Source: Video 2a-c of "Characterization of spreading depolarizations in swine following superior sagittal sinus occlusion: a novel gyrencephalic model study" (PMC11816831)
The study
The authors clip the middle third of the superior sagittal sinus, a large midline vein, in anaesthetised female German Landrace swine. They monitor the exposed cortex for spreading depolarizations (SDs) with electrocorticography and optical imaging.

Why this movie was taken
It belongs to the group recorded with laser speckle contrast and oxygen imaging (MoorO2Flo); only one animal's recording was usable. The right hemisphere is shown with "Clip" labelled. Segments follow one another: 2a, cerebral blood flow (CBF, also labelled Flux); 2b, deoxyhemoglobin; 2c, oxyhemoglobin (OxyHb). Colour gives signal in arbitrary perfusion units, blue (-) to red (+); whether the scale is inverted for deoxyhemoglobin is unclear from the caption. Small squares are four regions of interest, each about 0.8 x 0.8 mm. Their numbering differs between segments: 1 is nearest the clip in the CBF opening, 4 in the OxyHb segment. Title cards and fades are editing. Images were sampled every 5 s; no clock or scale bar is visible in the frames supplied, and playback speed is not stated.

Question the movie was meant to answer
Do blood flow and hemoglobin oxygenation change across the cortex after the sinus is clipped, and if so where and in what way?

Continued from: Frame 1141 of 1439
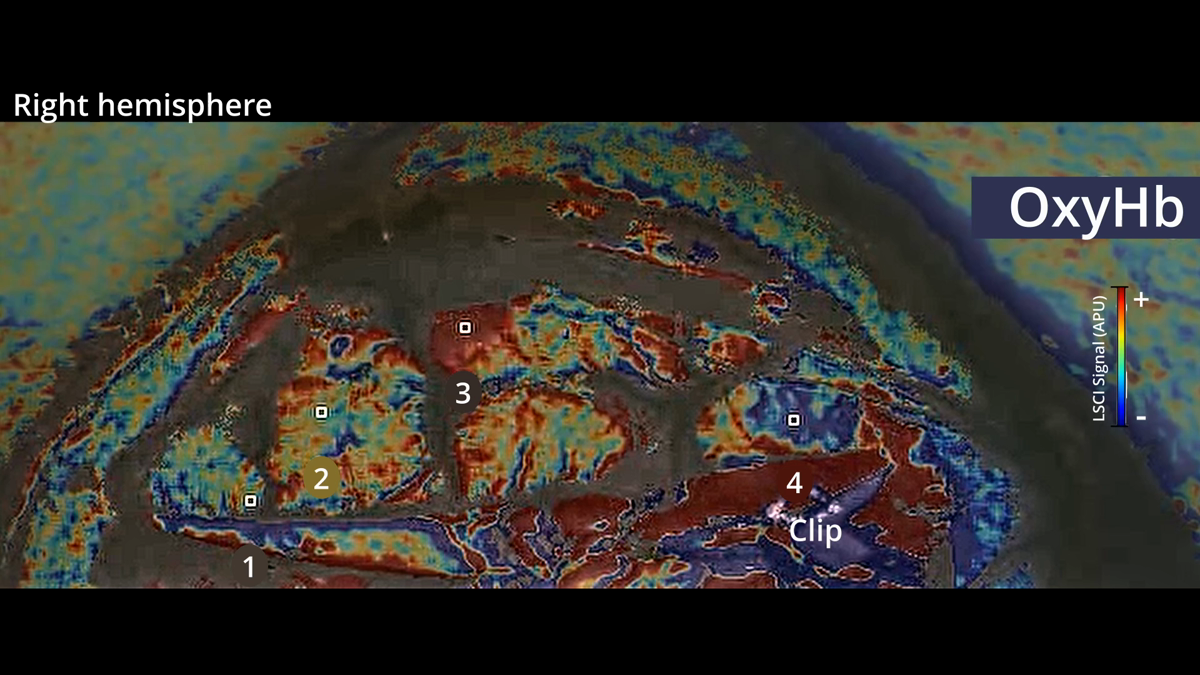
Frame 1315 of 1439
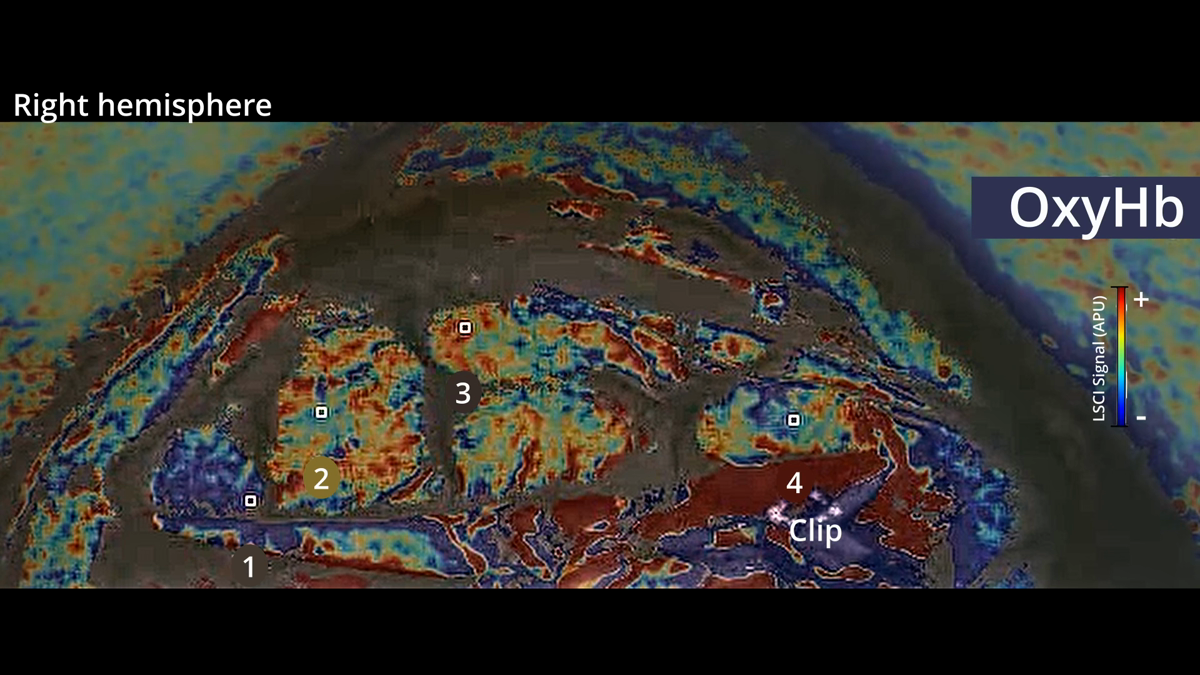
The depolarization-like wave finishes its route, crossing region 2's gyrus and then region 1's, and leaves an uneven aftermath. Oxyhemoglobin surges across region 2's lateral cortex and measurement site, then clears from the side facing region 3 while the side facing region 1 stays high. Region 1's rise starts at its border with region 2, fills the territory, then reverses abruptly into a deepening low. If the segments replay one event, region 1's deoxyhemoglobin had only returned to about its earlier level at this stage, so its low suggests less blood in the tissue, probably because arterioles dilate briefly and then constrict.

Region 4 had a similar low but partly recovers, so that deficit is not fixed. Most of region 2 settles near its pre-wave level. The tissue around region 3's site stays above its own, and because deoxyhemoglobin was also high there, some retained blood is likely, so I dismissed pooling too broadly.

The medial gyrus's edge facing region 2 reaches a peak while region 2 is high and then falls back, so the response was not strictly lateral. Near the end all the regions except region 1 brighten for a moment and fade again together, without a front; a systemic or measurement fluctuation explains that better than a wave.

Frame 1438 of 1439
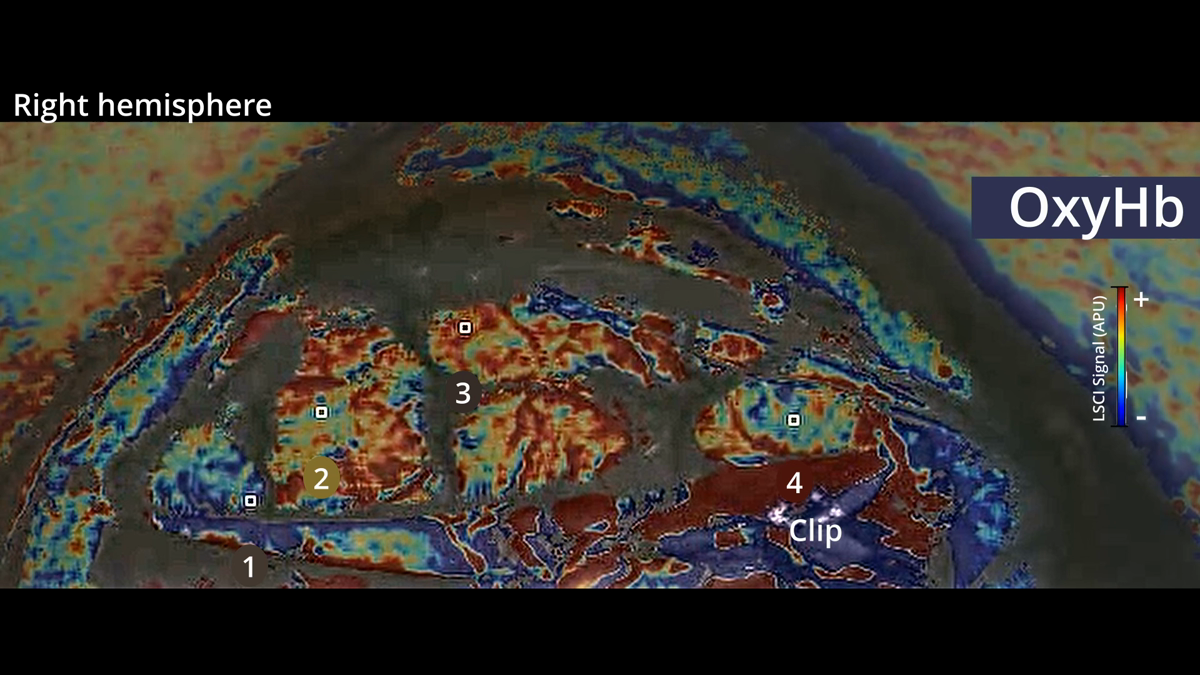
The cortex ends by regaining oxygenated blood broadly, without a new wave. Oxyhemoglobin first sits in a shared dip, about as deep in the medial gyrus and in region 2 as in region 3's lateral gyrus, then rises almost together in all three and stays high. No front crosses them, so shared vasodilation or a systemic change in pressure, carbon dioxide or oxygen is likelier than a second depolarization. Signal outside the brain rises slightly too, so measurement drift may contribute.

Region 1's deep deficit persists through the shared rise and lifts only slightly in the last part, suggesting that its arterioles are just beginning to relax. Region 4 gains both at its margins and in its core, but the core stays lower, so recovery beside the clip is incomplete.

If the segments replay one event, the medial gyrus's earlier deoxyhemoglobin fall fits delivery exceeding extraction, whereas high levels of both hemoglobins in region 3's lateral gyrus favour extra blood volume. Without a visible pre-clip baseline, the clip's causal role remains unproven.

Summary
Arterioles set blood supply to the cortex, and cortical veins drain it into the sagittal sinus. Oxygenation reflects delivery, extraction and blood volume. Frame numbers give the times, because the playback rate is unknown.

Flow showed little at first (64–76), then a local rise began beside the clip at region 4 (82). Hyperaemia filled that territory and moved to region 3 (by 256), then lateral region 2 and the near edge of region 1 (by 343). Deoxyhemoglobin fell along the same route (from 418 or earlier to 778), and oxyhemoglobin rose along it (958–1315). The clip shifts at the same stage of the flow and oxyhemoglobin segments, and the wave takes similar numbers of frames between territories in all three, so they very probably replay one recording. Delivery then briefly exceeded extraction. A travelling spreading depolarization probably dilated arterioles as it passed.

Afterwards deoxyhemoglobin stayed raised around regions 4 and 3 (778–880), while oxyhemoglobin fell low at regions 4 and 1 (1141–1315), probably through vasoconstriction, with continuing oxygen use at region 4. Another pig study found hyperaemia followed by mild, long-lasting oligaemia (PMC6572820). Finally, oxyhemoglobin rose almost together in regions 2 and 3 and the neighbouring medial gyrus, while recovery at 4 and 1 stayed partial (1438).

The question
The movie answers this partly. Flow and both hemoglobins change, mainly as a sequence of responses from region 4 through 3 and 2 to 1. Frames 256 and 343 show the flow rise; 430, 604 and 778 the deoxyhemoglobin fall; and 967, 1141 and 1315 the oxyhemoglobin rise. Slower, uneven changes follow (880, 1438), with some shifts shared across territories that are probably systemic or measurement effects. No clear ischaemia is evident in the flow segment, but it ends before most of the wave's aftermath.

The movie does not show that the clip caused these changes. The clip is present from the start, and there is no identifiable pre-clip baseline, closure time, unclipped control or electrocorticography in it, and only one usable animal. The study's intrinsic-signal movie does show similar fronts near the clip in both hemispheres and, later, in gyri farther from it, and blocking a small cortical vein can trigger spreading depression in mice (PMC5997957). Venous congestion therefore remains plausible but unproven.

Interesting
1. The wave advances through successive territories with pauses near large vessels, and mostly spares the medial gyrus beside region 3, except for the oxyhemoglobin rise along its edge facing region 2. Hidden sulcal cortex could delay or steer it. I am fairly confident of the route, less of the cause. Electrode grids combined with structural MRI could test this.

2. The aftermath differs between territories. Region 4 combines low oxyhemoglobin with high deoxyhemoglobin, which suggests extraction outpacing delivery. Region 1 has low oxyhemoglobin with little deoxyhemoglobin rise, which suggests less blood. Region 3's site ends high in both, which suggests retained blood. My confidence is low to moderate, because the units are arbitrary. Synchronised flow, total hemoglobin, tissue oxygen and venous pressure recordings, continued until recovery, could separate them.

3. Region 4's flow begins to rise before the clip shifts (82, then between 82 and 256), so that shift did not start the wave. The earlier clipping, surgical handling or congestion could have. My confidence in the order is moderate to high, and in any cause low. A logged closure time, sinus pressure and sham-clipped animals could test it.

